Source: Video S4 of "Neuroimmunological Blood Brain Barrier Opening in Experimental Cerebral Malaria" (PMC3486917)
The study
The authors infect mice with different rodent malaria parasites and compare neurological signs, brain histopathology and the blood brain barrier. They use intravital confocal microscopy through a cover-slipped cranial window over the parietal cortex to watch small vessels in anaesthetised animals.

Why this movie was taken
It is part of the description of how infected red blood cells behave in cortical microvessels. The mouse was infected with Plasmodium berghei ANKA expressing GFP (green = parasites inside red blood cells); this imaging was done at the onset of severe neurological signs, apparently in Swiss Webster mice (strain not stated for this file). Red is BSA-Texas Red, injected intravenously before surgery to label the plasma in the vessel lumen; non-fluorescent blood cells exclude it and look dark. Any blue signal is not explained in the caption. Single field: a larger vessel runs across the top and a capillary across the bottom. The printed clock runs from 0 to 22.82 s, about 0.8 s per frame; no scale bar is shown.

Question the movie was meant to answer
How do infected red blood cells and plasma behave over time in each of the two vessels?

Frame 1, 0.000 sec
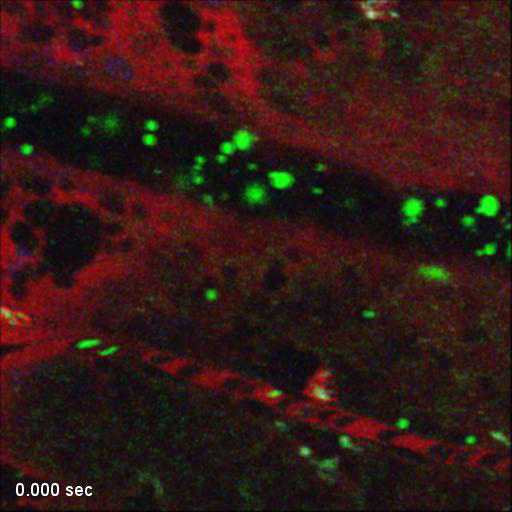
The system is the cortical microcirculation of a mouse with severe malaria. Normally, endothelial cells joined by tight junctions keep albumin in the blood, while plasma and deformable red cells flow through larger vessels and pass single file through capillaries. Here BSA-Texas Red reports where plasma albumin has gone, and GFP marks parasites inside red cells. The movie tests whether flow and barrier function fail together, and whether a large vessel and a nearby capillary fail alike.

The two vessels already differ. The capillary lumen holds labelled plasma broken by dark, slanted gaps, as expected from single-file red cells with plasma between them, plus a few infected cells. The larger vessel contains many infected cells, but almost no labelled plasma between them. Its lumen is probably packed with unlabelled red cells, although tracer that never entered or has since left would look similar. Albumin signal is instead strong along both its sides, surrounding dark, rounded, unlabelled structures, which suggests leakage across the vessel wall.

Parasite bodies in the larger vessel range from small dots to large spots, perhaps different stages or clusters. A few lie outside both vessels, either in haemorrhaged cells or in capillaries crossing the plane. One frame cannot establish flow, stasis or adhesion.

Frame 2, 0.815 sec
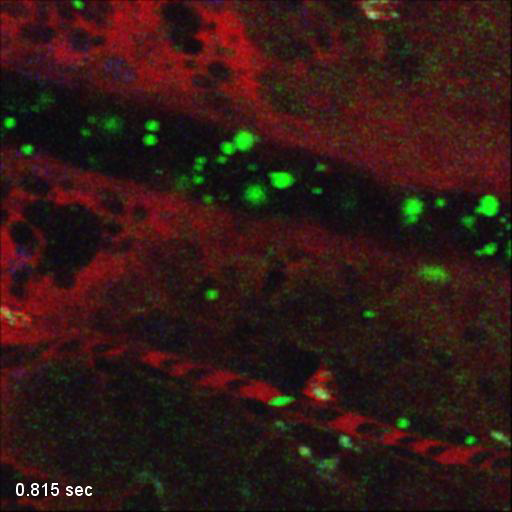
The two vessels now separate functionally: the capillary is perfused, while the blood column in the larger vessel is stalled. In under a second the capillary's whole sequence of plasma segments and dark blood-cell gaps has been replaced. The two infected cells near the bend are gone. A small infected cell mid-capillary has given way to a larger, elongated one close to the same site, but the plasma and cells around it differ, so it is probably a new arrival. Cells cannot be matched between frames, so direction stays open. Capillary cells lean at a common slant while stationary infected cells beside them stay round, so the slant probably comes mostly from cells moving during the scan.

In the larger vessel, parasites keep their positions across the full width of the lumen, not only along the wall. That favours a packed, arrested column over scattered adhesion with blood flowing past, although the unlabelled cells between them cannot be seen. Two round infected cells beside the capillary also stay put while its contents move, so they are either held at the wall or outside the stream. The albumin signal around the larger vessel is unchanged, too brief an interval to judge leakage.

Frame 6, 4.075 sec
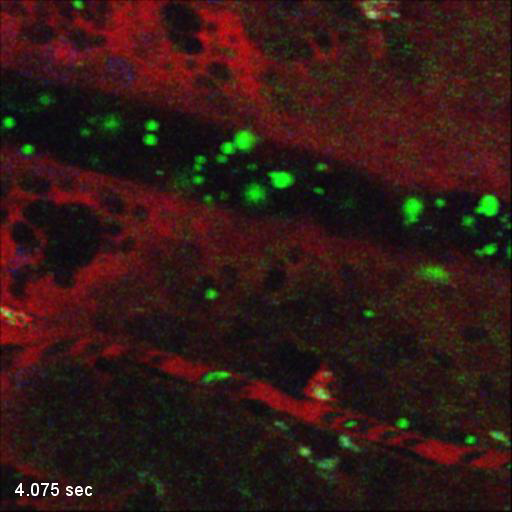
The capillary keeps flowing and carries infected cells along with the uninfected ones. Over these 3.3 s its infected cells repeatedly appear and disappear, from one to three in view at a time, and none in the stream holds its place. Parasite-bearing cells can therefore still pass this narrow lumen, probably by deforming, although motion during scanning also stretches their outlines. A longer plasma stretch now separates some blood cells, so they enter unevenly. The two round infected cells at the capillary's edge remain fixed, without visibly stopping the stream.

The infected cells in the larger vessel stay in place, so its stall outlasts a brief pause. Because labelled plasma still circulates next door, the stall is local rather than a loss of all circulation, and the dark lumen is not explained by tracer clearance from the blood. Plasma escaping through its wall could have left the cells packed, but that loss is not seen happening: the surrounding albumin is unchanged.

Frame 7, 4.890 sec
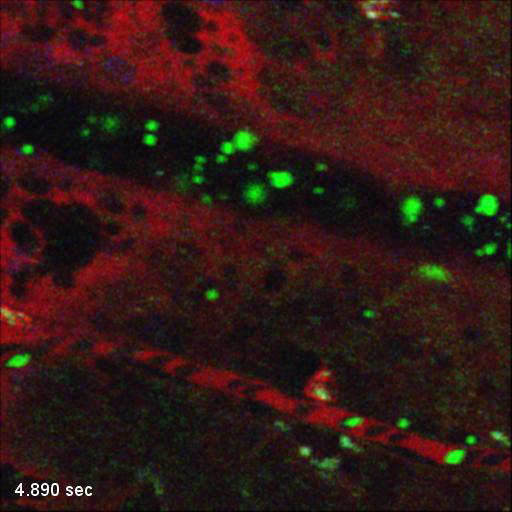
The capillary is now carrying two bulky infected cells, one at the far end beyond the bend and one toward the other end, each with a GFP body spanning nearly the full lumen. Neither was there 0.8 s earlier, so both arrived with the stream. Their size suggests late-stage parasites or multiply infected cells, either of which should be stiffer than an uninfected red cell. Even so, neighbouring plasma segments and dark cells have been replaced, and the dark cells slant as before, so blood shows no clear slowing. A long plasma stretch lies on the bend side of the bulky cell farther from the bend, and closely spaced dark cells on the other. Slow, stiff cells elsewhere can hold up a queue like this, but with flow direction unknown the pattern may be chance; the next frame will show whether it lodges.

A third infected cell lies mid-capillary where a slimmer one was seen 0.8 s ago. Its larger GFP body and changed surroundings make it probably a different cell. The two fixed ones beside the capillary remain.

The larger vessel's infected cells are still arrested, with no convincing change among its dim signals. The surrounding albumin is unchanged.

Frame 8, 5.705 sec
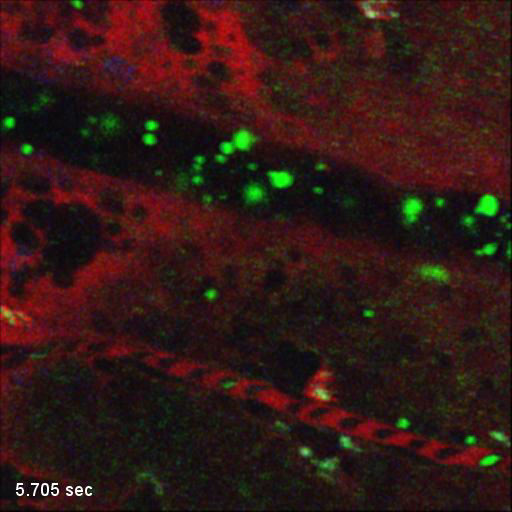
The capillary did not trap the large infected cell: its earlier site now holds plasma and uninfected cells, so a bulky parasite did not plug this vessel. A slimmer, elongated infected cell lies farther toward the same end. It is probably not the large cell creeping forward, because single-file cells keep their order, yet the infected cell that was two uninfected cells away from the large one has no counterpart at that spacing. More likely the train moved on and different infected cells came into view, including a small one mid-capillary.

Uninfected cells are now spaced more evenly, with short plasma segments between them. The long plasma gap and bunching noted earlier therefore passed through, which weakens the idea of a queue behind a stiff cell and fits uneven entry from upstream.

The two fixed infected cells still sit beside the moving stream. The larger vessel's infected cells remain arrested, and the surrounding albumin is unchanged.

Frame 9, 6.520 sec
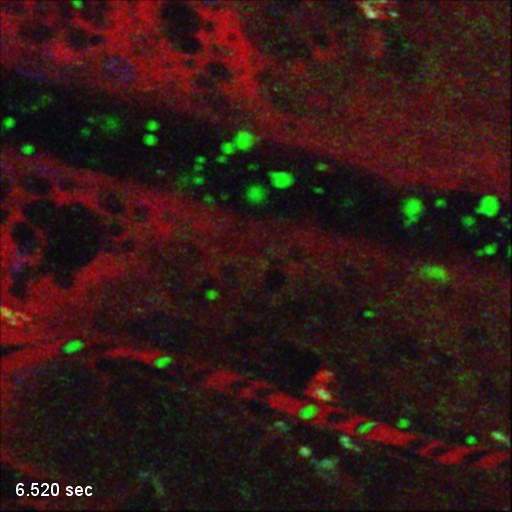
The capillary now carries four infected cells at once, more than the one to three seen before, and still does not block. All four are new to their positions, and the plasma and dark-cell pattern between them has been replaced, so the stream kept moving. Infected cells thus arrive irregularly, but the counts so far vary no more than chance arrival would produce, so clustering is not shown.

Beyond the bend, a segment that was mostly dark has filled with labelled plasma up to the first infected cell. The surrounding tissue looks the same, so this is more likely a change of contents, from packed cells to plasma, than of focus. Three infected cells have plasma on the side toward the bend and dark cells or dark lumen on the other, as if slow, stiff cells led short queues. The fourth shows the reverse, so uneven entry explains the spacing equally well, and flow direction stays open.

The two fixed infected cells remain beside the stream. The larger vessel's column is still arrested, with no clear change in surrounding albumin.

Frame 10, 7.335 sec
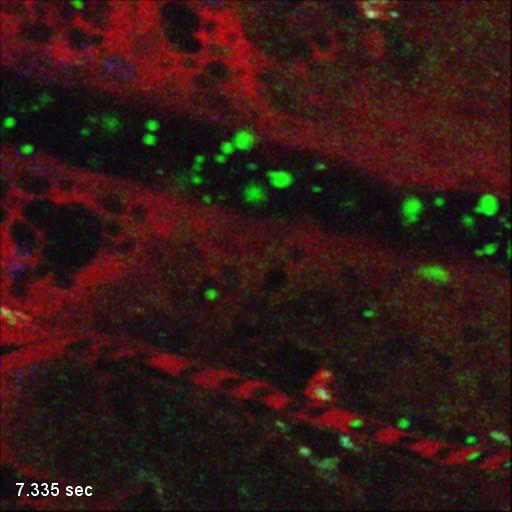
The capillary has cleared all four infected cells in one 0.8 s interval, so even the densest group so far was carried through without lodging. One small infected cell now lies mid-capillary and another near the end away from the bend, with a possible third at the edge of view. Their spacing and the plasma between them do not match the previous train, so they are probably new arrivals, and direction remains unresolved. Uninfected cells again alternate with short plasma segments along most of the vessel, and a dark cell now interrupts the plasma near the bend. Cell supply thus fluctuates without visibly stopping flow.

The earlier idea of infected cells leading queues needs caution: GFP marks the parasite, so dark lumen touching it may simply be the rest of its host red cell.

The two infected cells beside the stream stay fixed. The larger vessel's infected cells remain arrested and its surrounding albumin unchanged, so nearby capillary flow persists without relieving that stall.

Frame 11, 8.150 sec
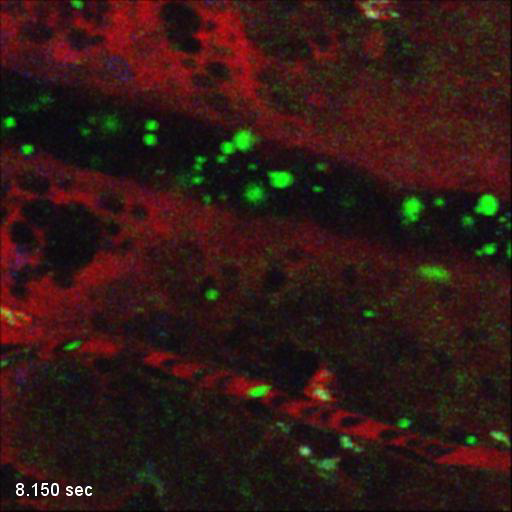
The capillary has again exchanged its contents while the larger vessel stays stalled. The small infected cells in its stream are gone, replaced by a bright one mid-capillary, its GFP body spanning much of the lumen, and a slimmer one near the bend. Their wider spacing and different sizes argue against the earlier pair having simply shifted. Both newcomers are drawn out at a slant like the uninfected cells around them, whereas the two fixed infected cells beside the stream remain round. That contrast fits cells moving during the scan, perhaps with some true deformation.

Plasma partly surrounds one uninfected cell mid-capillary, so it does not seal the lumen. Such a plasma layer normally lubricates red-cell passage. Away from the bend, closely spaced cells give way to a long plasma stretch, so cell supply is still uneven.

The larger vessel's infected cells hold their positions, and surrounding albumin is unchanged.

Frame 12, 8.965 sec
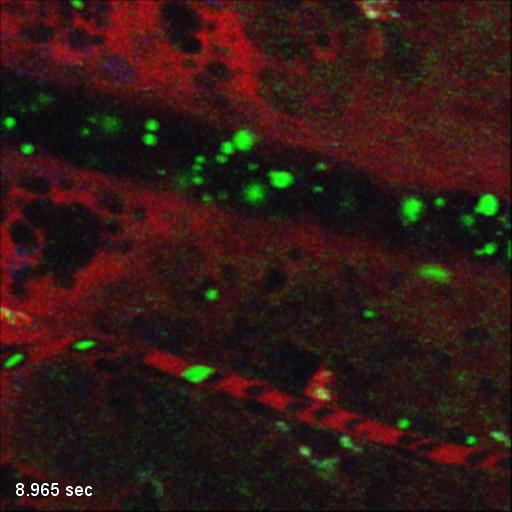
The capillary is again carrying parasites, now with three infected cells in view. The largest sits mid-capillary, its GFP body nearly filling the lumen, with a plasma stretch on its bend side and a dark cell or the rest of its own host cell on the other. Two slimmer ones lie at and beyond the bend, separated by labelled plasma.

Two of these infected cells would match the previous pair if the train had shifted about one-eighth of the field toward the bend. However, the third, lying between them, has no visible predecessor, and the uninfected-cell pattern does not shift to match. The fit is therefore probably chance, and direction stays unresolved. Away from the bend, the long plasma stretch is now broken up by cells, again showing fluctuating supply.

One frame cannot tell whether the large cell has slowed. The two fixed infected cells beside the stream, the larger vessel's arrested column and its surrounding albumin are unchanged.

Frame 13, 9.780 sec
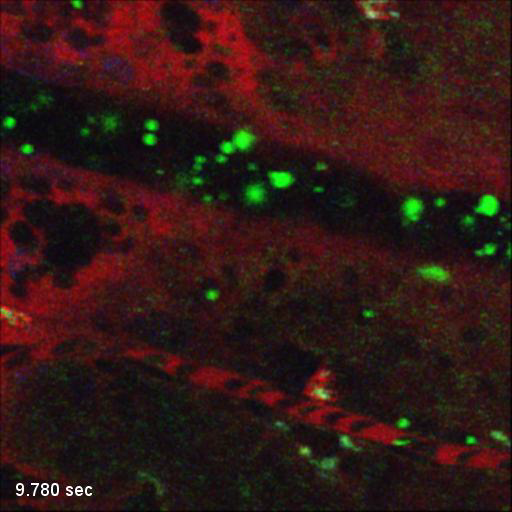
The capillary has let the large infected cell go: the site its GFP body nearly filled now holds plasma and uninfected cells, so that cell had not lodged. Both infected cells around the bend have gone too, replaced by unlabelled dark cells, so the stream now carries almost only uninfected blood. The one parasite newly in view is a thin sliver at the lumen edge, across from a fixed infected cell. It is probably a small parasite caught in passing, but a brief wall contact would look the same.

Away from the bend, that sliver borders a stretch with little labelled plasma, probably closely packed cells, possibly including its own host cell. Elsewhere, short plasma segments again separate single cells. Parasite load therefore swings from three cells to one without any sign that infected cells are accumulating.

The two fixed infected cells, the larger vessel's arrested column and its surrounding albumin are unchanged, so the contrast between the vessels now spans nearly 10 s.

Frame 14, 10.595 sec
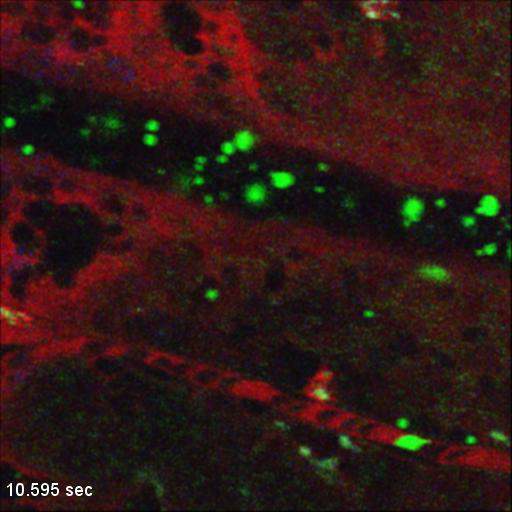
The capillary stream has brought in another large infected cell, its GFP body filling most of the lumen beside a fixed infected cell, almost exactly where the thin sliver lay 0.8 s ago. It is probably a new arrival, since the plasma and cell pattern around it has also been replaced. The shared site alone does not show that one cell paused and rotated. This body and the dark cells around it keep the usual slant of the moving stream, so there is no clear sign that it is held. Its tapered end, pointing away from the bend, could be deformation or motion during the scan.

Just past that end, the lumen lacks plasma signal in both frames. Labelled plasma filled this stretch several times earlier, so it is not a fixed narrowing or a dip out of focus; dark cells, including probably the rest of the host cell, exclude plasma there.

Toward the bend, thin plasma rims outline several uninfected cells, so they do not seal the lumen, and plasma has replaced cells at the bend itself. Supply remains uneven.

The larger vessel's infected cells remain arrested, and its surrounding albumin is unchanged.

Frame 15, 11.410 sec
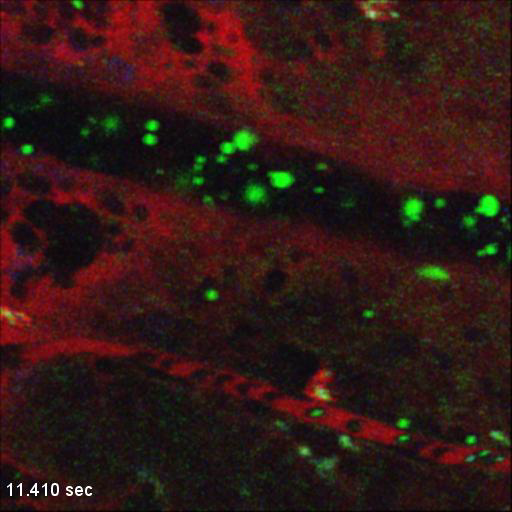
The capillary stream has carried off the large infected cell, which therefore did not plug the lumen, and now brings several smaller GFP bodies. Mid-capillary, one sits inside a dark rim surrounded by plasma. The rim is probably its host red cell, directly supporting the caution that GFP shows only the parasite. This cell and an uninfected one nearby lie in a long plasma stretch without filling the lumen, while plasma now runs unbroken around the bend, so cell supply is locally sparse. Away from the bend, three slim signals lie close together. The middle one looks like the other parasites, but the outer two carry a paler, mixed signal. They may be other blood elements, such as platelets or autofluorescent leukocytes, rather than parasites.

Beside the fixed infected cell, GFP occupies the same site for a third frame, as sliver, large body, then small spot. Such different bodies, with a replaced cell train, are most simply three passing cells. The adjoining gap is again poor in plasma, but plasma has filled it before, so dark cells are probably passing there.

The larger vessel's infected cells remain arrested, with no clear change in surrounding albumin.

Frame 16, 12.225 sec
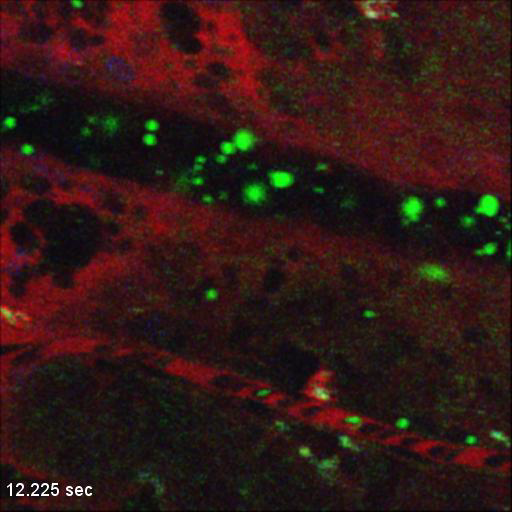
The capillary stream keeps moving and has become more cell-dense: the long plasma stretch is replaced by closely spaced, slanted dark cells with short plasma segments between them. Two infected cells are now in view, one mid-capillary and one nearer the bend, while the three slim signals away from the bend have gone. The pair has nearly the spacing of two earlier infected cells, as if shifted toward the bend. However, the cells between them differ, and the slim signals that should follow are absent, so the resemblance is probably chance and direction stays unresolved.

Beside the fixed infected cell, the lumen site that held GFP for three frames has cleared, so nothing lodged there. Plasma and cells now also occupy the adjoining stretch, as expected if passing cells had excluded plasma from it.

The two fixed infected cells remain, the larger vessel's infected cells are still arrested, and its surrounding albumin is unchanged.

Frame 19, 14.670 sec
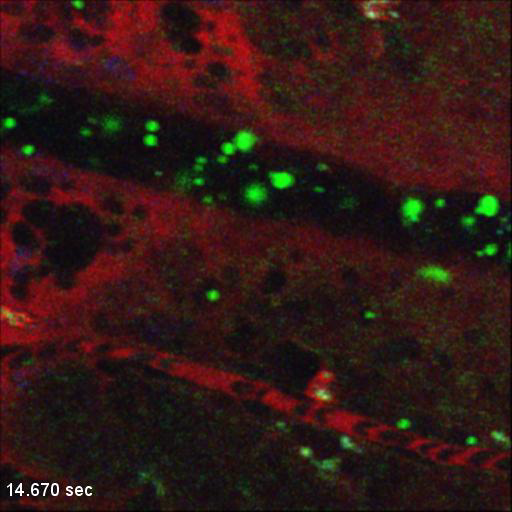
The capillary keeps moving blood while its parasite load falls again. Both infected cells seen in the stream at 12.2 s left within 0.8 s, leaving no parasite in view at 13.04 s. Two others, one at the bend and one beside a fixed infected cell, appeared later and were also cleared, leaving at most a faint parasite signal beyond the bend. GFP returned to the site beside that fixed cell for only one frame. With about two infected cells in view at a time, such repeats are expected by chance, so no slowing there is shown. Closely stacked, slanted uninfected cells now fill the end away from the bend, while longer plasma stretches lie mid-capillary. Crowding therefore occurs without visible parasites and needs no stiff infected cell to cause it.

A stationary structure against the capillary carries albumin tracer and a pale, mixed signal. It is possibly a perivascular phagocyte that has taken up leaked albumin, though autofluorescence or a short vessel branch could contribute.

The larger vessel's infected cells stay arrested, with surrounding albumin unchanged.

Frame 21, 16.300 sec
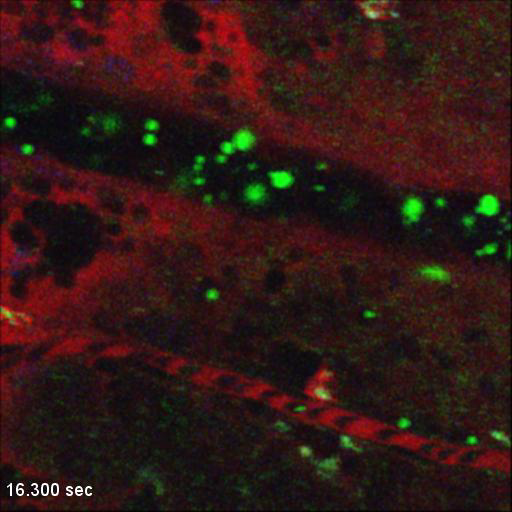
The capillary sends three more infected cells through without retaining them. All three came into view within 0.8 s: two on the bend side, and one in the stream between the two fixed infected cells. By 16.3 s none of those positions holds GFP. Three at once is within the usual range here, so it need not be a burst. One slim GFP body now lies mid-capillary inside a dark outline, probably its host red cell. No common shift matches this cell to the earlier three without losing the others, so direction remains unresolved. The passage between the fixed cells shows that they neither block the lumen nor visibly capture infected cells there.

Uninfected cells now alternate fairly regularly with plasma along most of the vessel, and plasma has refilled the segment beyond the bend, so the earlier crowding cleared.

The albumin-bearing structure against the capillary keeps its shape and mixed signal while blood beside it is replaced. That argues against a flowing side branch, but fits a perivascular phagocyte, autofluorescence or a stagnant stub.

The larger vessel's infected cells are still arrested, with surrounding albumin unchanged.

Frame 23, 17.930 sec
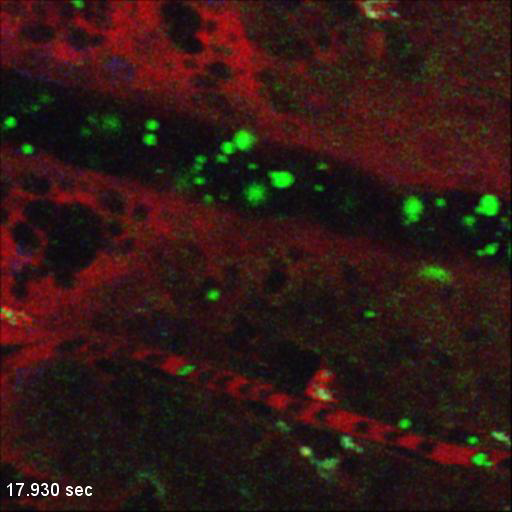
The capillary is still flowing and has again exchanged its contents. The slim infected cell seen mid-capillary at 16.3 s has left its position. Two infected cells were in view 0.8 s later, one slim near the bend and one mid-capillary. The pair now in view has almost the same spacing, about a quarter of the field farther from the bend.

That resemblance is probably chance. The plasma segments and uninfected cells around the two do not shift with them, and the partner's GFP body is now larger and irregular. Cells in a single-file stream keep their order, so a real step would carry the whole train along. New arrivals are therefore likelier, and direction stays unresolved.

The larger infected cell lies in the stream beside the fixed cell farther from the bend; one frame cannot show whether it slows. The uninfected cells upstream and downstream of it still slant like those in other frames, so the stream as a whole has not clearly slowed. Closely spaced cells have replaced plasma around the bend, so supply still fluctuates.

The two fixed infected cells, the larger vessel's arrested infected cells and its surrounding albumin are unchanged.

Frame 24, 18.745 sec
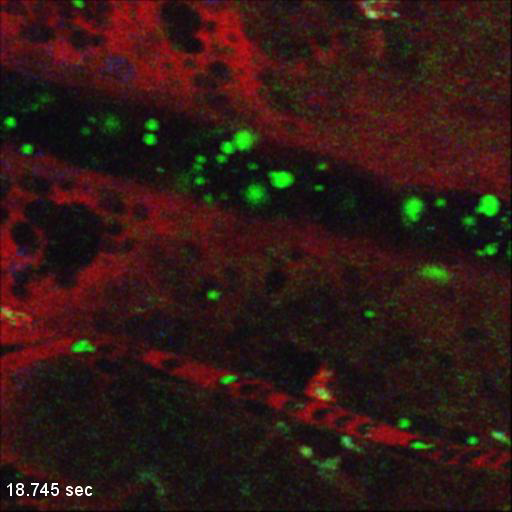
The capillary no longer holds the large infected cell that lay beside the farther fixed cell, so its position there was a passing one. Closely stacked, slanted uninfected cells now occupy that stretch, meaning crowding again formed without a parasite lodged in it. Three infected cells are in view: a bulky one at the bend, a slim one mid-capillary and a tapered one between the fixed cells. Plasma has refilled the segment beyond the bend right up to the bulky cell, while a long plasma stretch lies on the bend side of the tapered one.

The bulky cell has the same irregular outline as the one just lost, and both have plasma on their bend side. One cell may therefore have travelled most of the field toward the bend in 0.8 s. A step that large would explain why cells are so rarely recognised twice, but one resemblance, with little overlap left to check it, does not settle direction.

The fixed infected cells, the larger vessel's arrested infected cells and its surrounding albumin are unchanged.

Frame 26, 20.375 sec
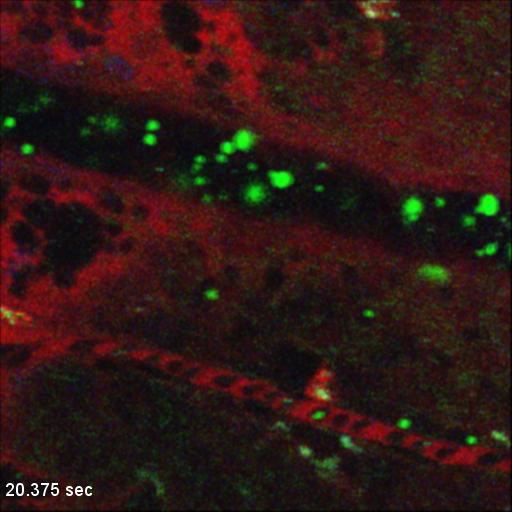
The capillary cleared its three infected cells within 0.8 s, including the bulky one at the bend, and then settled into an almost regular single file of uninfected cells. Only a small, dim parasite was clearly in view mid-capillary at 19.56 s, just past the albumin-bearing structure. A brighter one now lies close to that site, slightly nearer the bend. One slowed cell could explain both, but the long plasma stretch beside the first has become short segments between closely spaced cells. A single-file stream could not exchange its neighbours that way, so a new arrival is likelier. Faint, pale slivers also in the stream carry a mixed signal unlike GFP alone, so they may be platelets or other blood elements.

The stacked cells away from the bend have given way to wider-spaced ones, while cells now interrupt the plasma at and beyond the bend. Supply has thus evened out without any sign that infected cells are being retained, and direction remains unresolved.

The two fixed infected cells stay beside the stream. The larger vessel's infected cells remain arrested after 20 s, with surrounding albumin unchanged, so its stall persists despite a perfused neighbour.

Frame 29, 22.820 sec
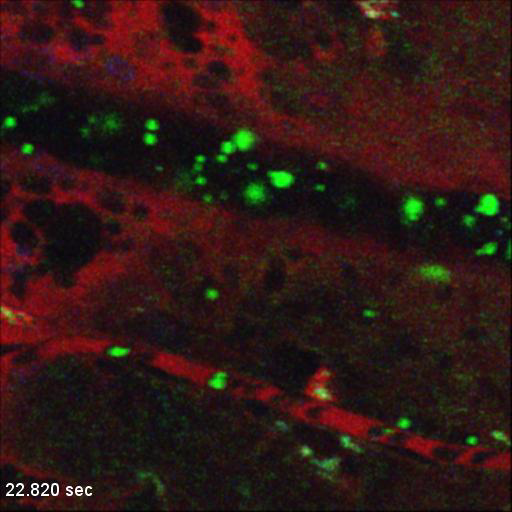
The capillary is still perfused at the end of the recording, again carrying several infected cells. A parasite lay near the albumin-bearing structure for a third frame at 21.19 s, now paired with a second, but both sites had cleared by 22.0 s. Brief slowing cannot be excluded there, but the neighbouring cells changed each time, so passing cells are likelier. A similarly spaced pair then appeared farther from the bend, but the plasma pattern does not confirm a shift, so direction remains unresolved. That pair has gone too. A slim parasite now lies near the bend, a bulky, two-lobed one mid-capillary, perhaps from a multiply infected cell, and a faint sliver beside a fixed infected cell. Long plasma stretches have returned.

The larger vessel's infected cells have stayed arrested for nearly 23 s, so the stall is local and sustained. Its surrounding albumin has not increased; it fell about 6%, as did tissue farther away, probably by bleaching. Most of it was therefore there before recording began. The movie shows stall and apparent leakage together, but not which came first, or whether packing, adhesion or downstream obstruction holds the column.

